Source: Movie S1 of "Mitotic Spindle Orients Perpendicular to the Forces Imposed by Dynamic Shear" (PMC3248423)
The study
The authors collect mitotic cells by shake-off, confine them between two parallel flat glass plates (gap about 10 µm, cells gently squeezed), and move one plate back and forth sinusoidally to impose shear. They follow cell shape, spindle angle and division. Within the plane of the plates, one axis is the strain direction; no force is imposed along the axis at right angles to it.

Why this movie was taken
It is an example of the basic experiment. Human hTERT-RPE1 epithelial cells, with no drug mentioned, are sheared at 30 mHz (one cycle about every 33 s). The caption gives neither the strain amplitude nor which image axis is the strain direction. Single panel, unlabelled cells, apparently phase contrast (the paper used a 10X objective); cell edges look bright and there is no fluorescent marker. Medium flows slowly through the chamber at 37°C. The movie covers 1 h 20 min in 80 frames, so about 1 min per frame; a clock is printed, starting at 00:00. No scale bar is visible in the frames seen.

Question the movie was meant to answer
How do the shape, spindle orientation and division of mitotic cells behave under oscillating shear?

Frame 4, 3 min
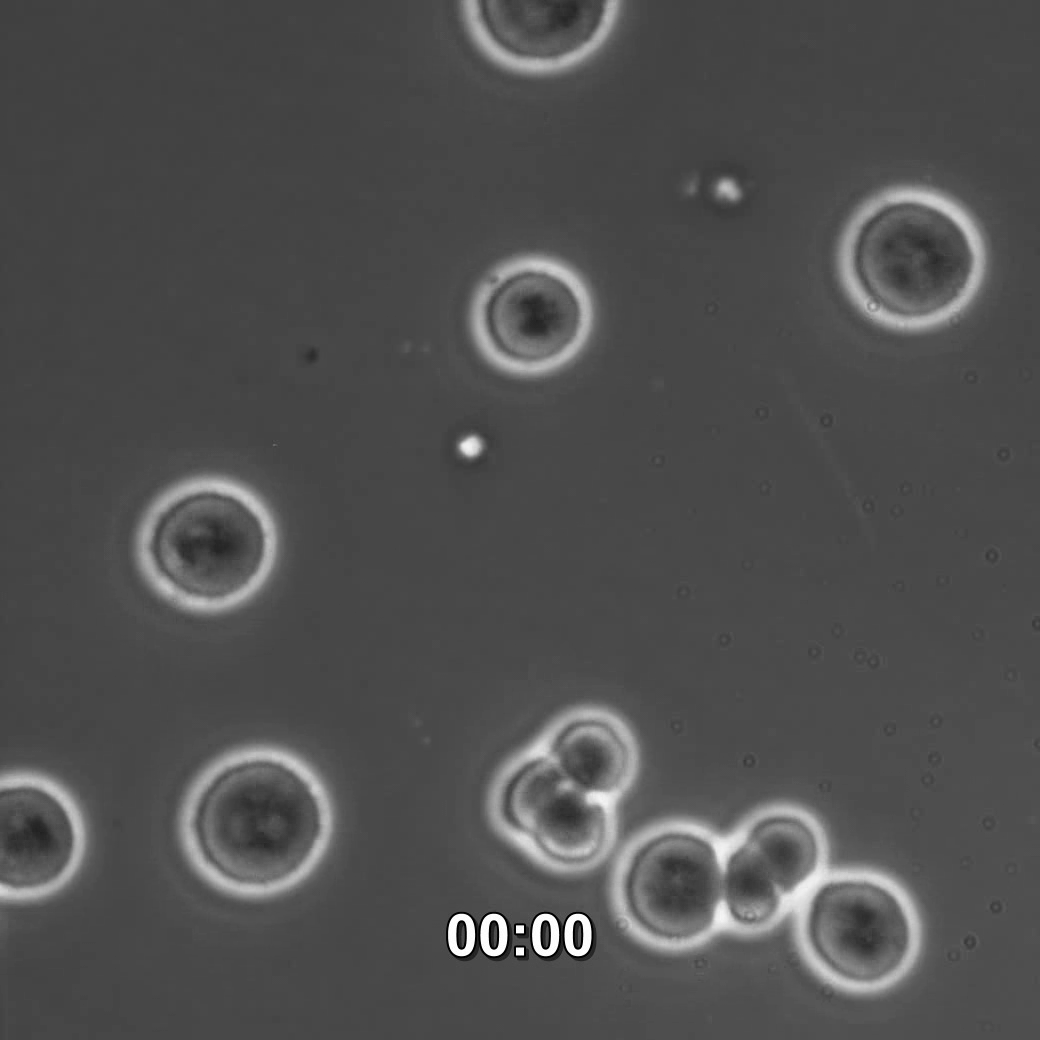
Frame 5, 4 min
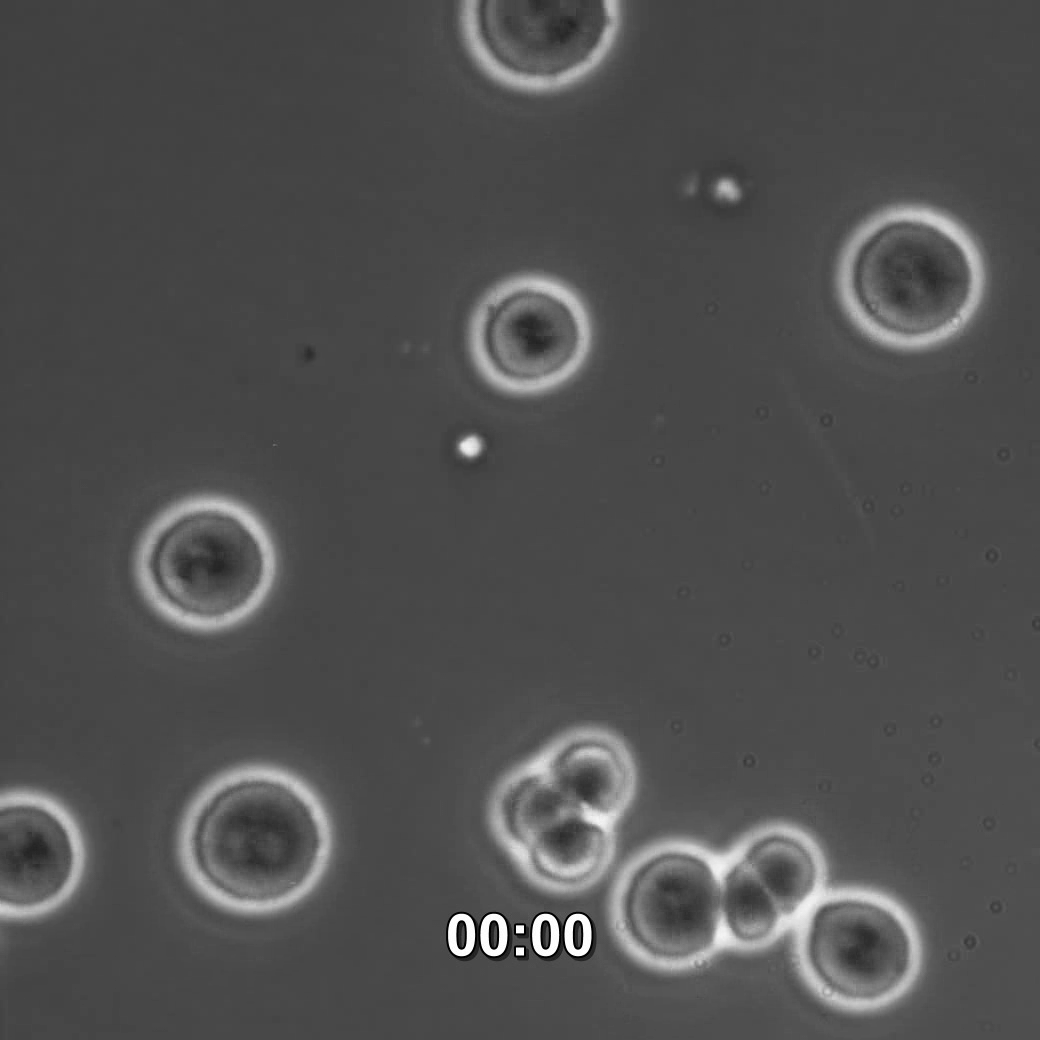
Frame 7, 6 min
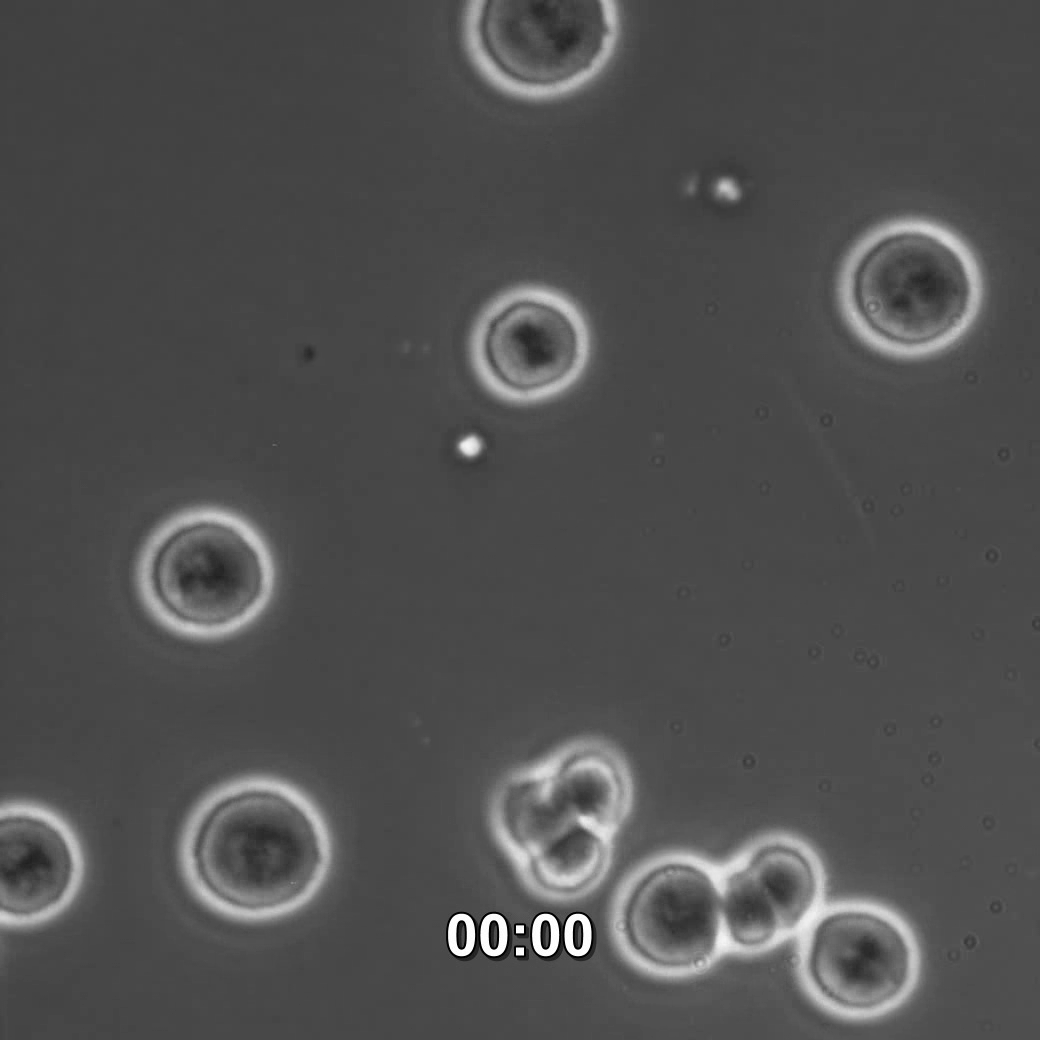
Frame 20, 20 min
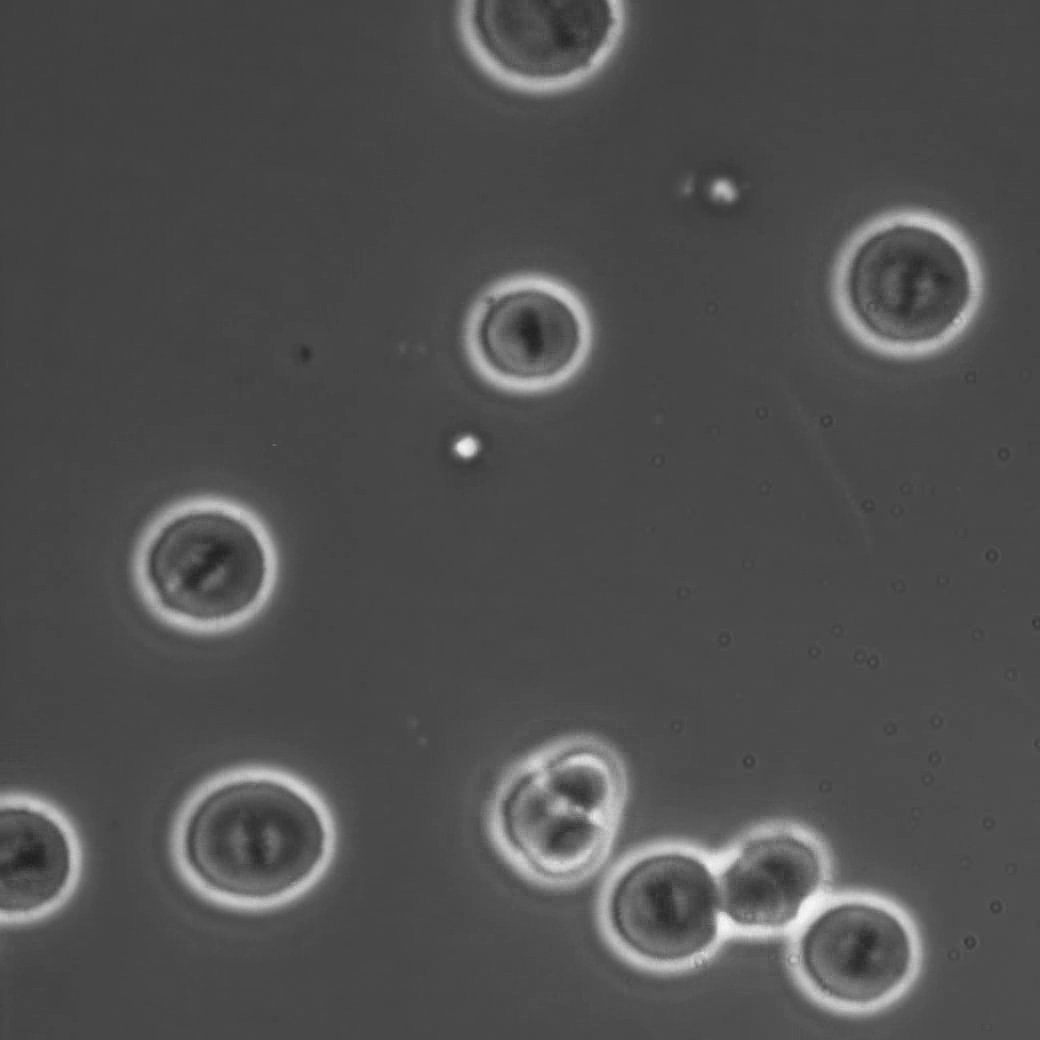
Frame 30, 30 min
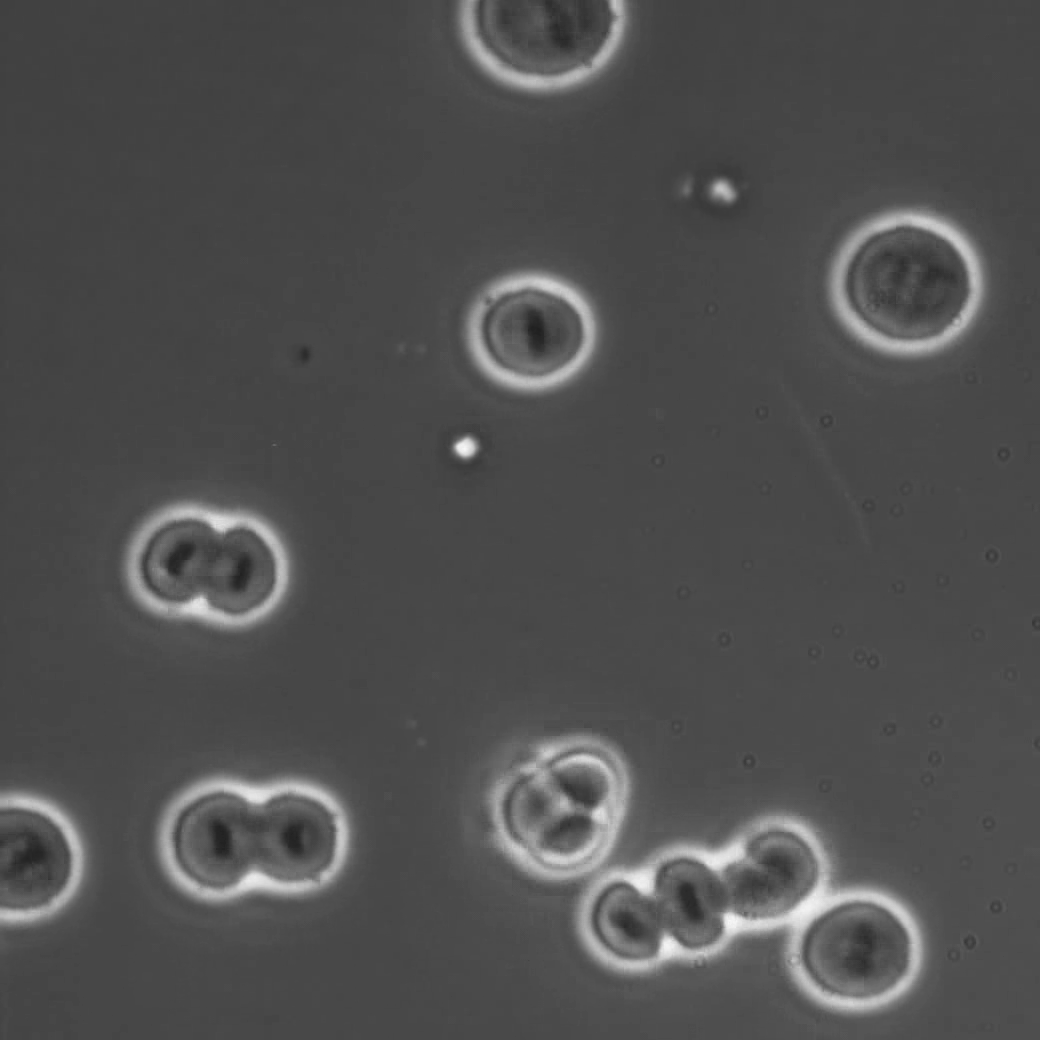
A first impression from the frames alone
A cytoplasmic granule seems to stay put while the metaphase plate turns. Frames: bright specks near one edge of this cell appear to keep about the same place from 18 to 27 min, while the dark plate turns from oblique to nearly along the strain axis and the chromosomes then part. Inference: if these are the same granules, the spindle turned relative to the cytoplasm and cortex, and the whole cell did not turn in the plane. That would favour cortical pulling on astral microtubules over passive whole-cell rotation. The specks are close to the resolution limit.

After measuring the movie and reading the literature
The spindle turns further than the cell around it
In sheared dividing cells the chromosome plate turns further than the cell around it: a bright speck in one cell lags far behind its plate, the edges of three of four cells in a second movie do not turn at all, and the fourth turns about half as far as its plate.

A cell can turn its division axis by swinging the spindle inside itself or by rolling bodily. A nearly round outline cannot tell these apart, so a mark fixed to the cell is needed. The first reader proposed a granule in one sheared RPE1 cell.

What speaks against it comes first. There is one speck, not several. Over frames 9-25 it creeps with the plate, 0.67 +/- 0.18 against 2.46 +/- 0.19 degrees per frame. This cell's outline is too smooth to show whether its surface turned. And one cell in Movie S2 does turn bodily.

Within the reader's frames, 18-27, the observation holds: the speck stays at 204-211 degrees while the plate goes from 43 to an anaphase axis equivalent to 75-79. Some of the last jump may be tilt out of the plane. Texture agrees: rotation falls from 28 degrees at the centre to 4 at the rim after removing fixed shading, whereas an injected rigid turn reads 28-30 in every ring (controls). The spindle therefore turned much further than the rest of the cell.

Movie S2, where the shear direction is switched, gives a wider test. I measured the fine relief of the edge, with the ellipse removed, in four cells. In three of four it did not turn (steps of -2 to +2 degrees) while the plates turned about 58, 60 and, noisily, 22 degrees. In the fourth the whole outline turned 26-34 degrees while its plate turned about 60. In all four the plate outran the edge. The three still cells carry edge bumps or notches that might be tethers, so tethering may decide which cells turn. The claim reaches these five cells, under shear; no unsheared movie is available.

The reader's step to cortical pulling on astral microtubules is untested here. A spindle turning inside a cell could be pulled, pushed or carried. In the source paper orthovanadate, which delays anaphase, did not slow rotation, while blocking actomyosin did. That speaks against the dynein version.

The paper plots spindle angle and cell axis separately (Fig 4C-D), from which relative rotation can be read, but uses no body-fixed mark and does not discuss whole-cell turning. Spindles rotating inside human cells are already known from light-moved NuMA, and whole-cell rotation from worm and mouse embryos. What is left is modest: marks showing that spindle and body turn by different, cell-dependent amounts. Dragged cytoplasm is suggested in two cells and contradicted in one. Labelled poles with surface beads would decide both questions.

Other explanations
1. Whole-cell rotation in the plane. For: the S2 top cell's outline turned 26-34 deg; the S1 speck and outer rings creep in the plate's sense. Against as sole cause: plate exceeds edge in 4 of 4 S2 cells; speck ratio about 0.23-0.27. Sole cause in the target: about 5%. Partial contribution in the target: about 45%.

2. Tilt out of the image plane read as turning. For: ring-like plate at frame 25, and about 25 deg of the change at anaphase onset. Against: steady rise from 31 to 53-59 deg over frames 12-23 with a sharp plate. Sizeable share of the last jump about 25%; whole account about 7%. Not testable without depth.

3. Speck is optical or compression. For: small, 10X, compressed. Against: travels with the cell, persists, goes into one daughter. About 7%.

4. Edge marks in S2 are tethered to glass, so they report the anchor. For: debris nearby; the cell without a marked bump is the one that turned, so tethering may be what stops the turn. Against: debris circles move relative to the bump. About 30%; even then spindle and body moved apart.

5. Low outer-ring rotation forced by fixed shading. Tested and rejected: injection under fixed shading is recovered (24-33 deg), and subtraction leaves the gradient.

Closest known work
Nearest: PMC6037482 (Okumura 2018, passages opened): moving cortical NuMA by light rotates the spindle about 90 deg inside human cells (55% of 11 cells). Same: spindle turns within the cell. Differs: no shear, imposed torque.

PMC3248423 (source, opened): same cells; spindle rotation, cortex reshaping and dynein test; no body-fixed marks.

PMC7521479 (passages opened): HeLa spindles reorient in rounded cells through LGN and astral forces; cortical cue, no tracked cytoplasm in the passages read.

PMC11194556 (passages opened): whole-cell rotation by the cytokinetic ring in C. elegans, and in compressed mouse zygotes; the turning S2 cell resembles it only loosely, since it began turning in metaphase.

O'Connell and Wang 2000: not in the open collection, known from citations only. Left as new: body-fixed marks showing spindle and cell turning by different amounts under shear, and differing between cells. Searches 16 and 32 found no match for cytoplasm carried round by a turning spindle.

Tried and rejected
My first report claimed that the cell does not turn; the S2 top cell, which I had left out, speaks against that as a rule, and the claim is narrowed. Edge test on the three S1 cells: outlines too smooth, target and lower-left edge shifts meaningless (44 and 46 deg at correlations 0.44 and 0.54); halo shifts are near 0 but shared shading could give that. Intensity-weighted plate angle rejected for a bar fit. First S2 tracking slid onto neighbours and was discarded. The bottom-cell notch is not traceable by halo minimum after frame 15. The mid-cell plate fit is noisy, with outliers at frames 2 and 12, and its rings are unusable. The left cell's outermost ring had correlation 0.27 in the first step and the bottom cell's 0.41. Annulus with the speck masked gave 2-6 deg. The right-hand S1 cell, with little plate turn, still read 9-12 deg in middle rings. The right-hand cell's speck is a dirt ring. The height of the speck is unresolved.

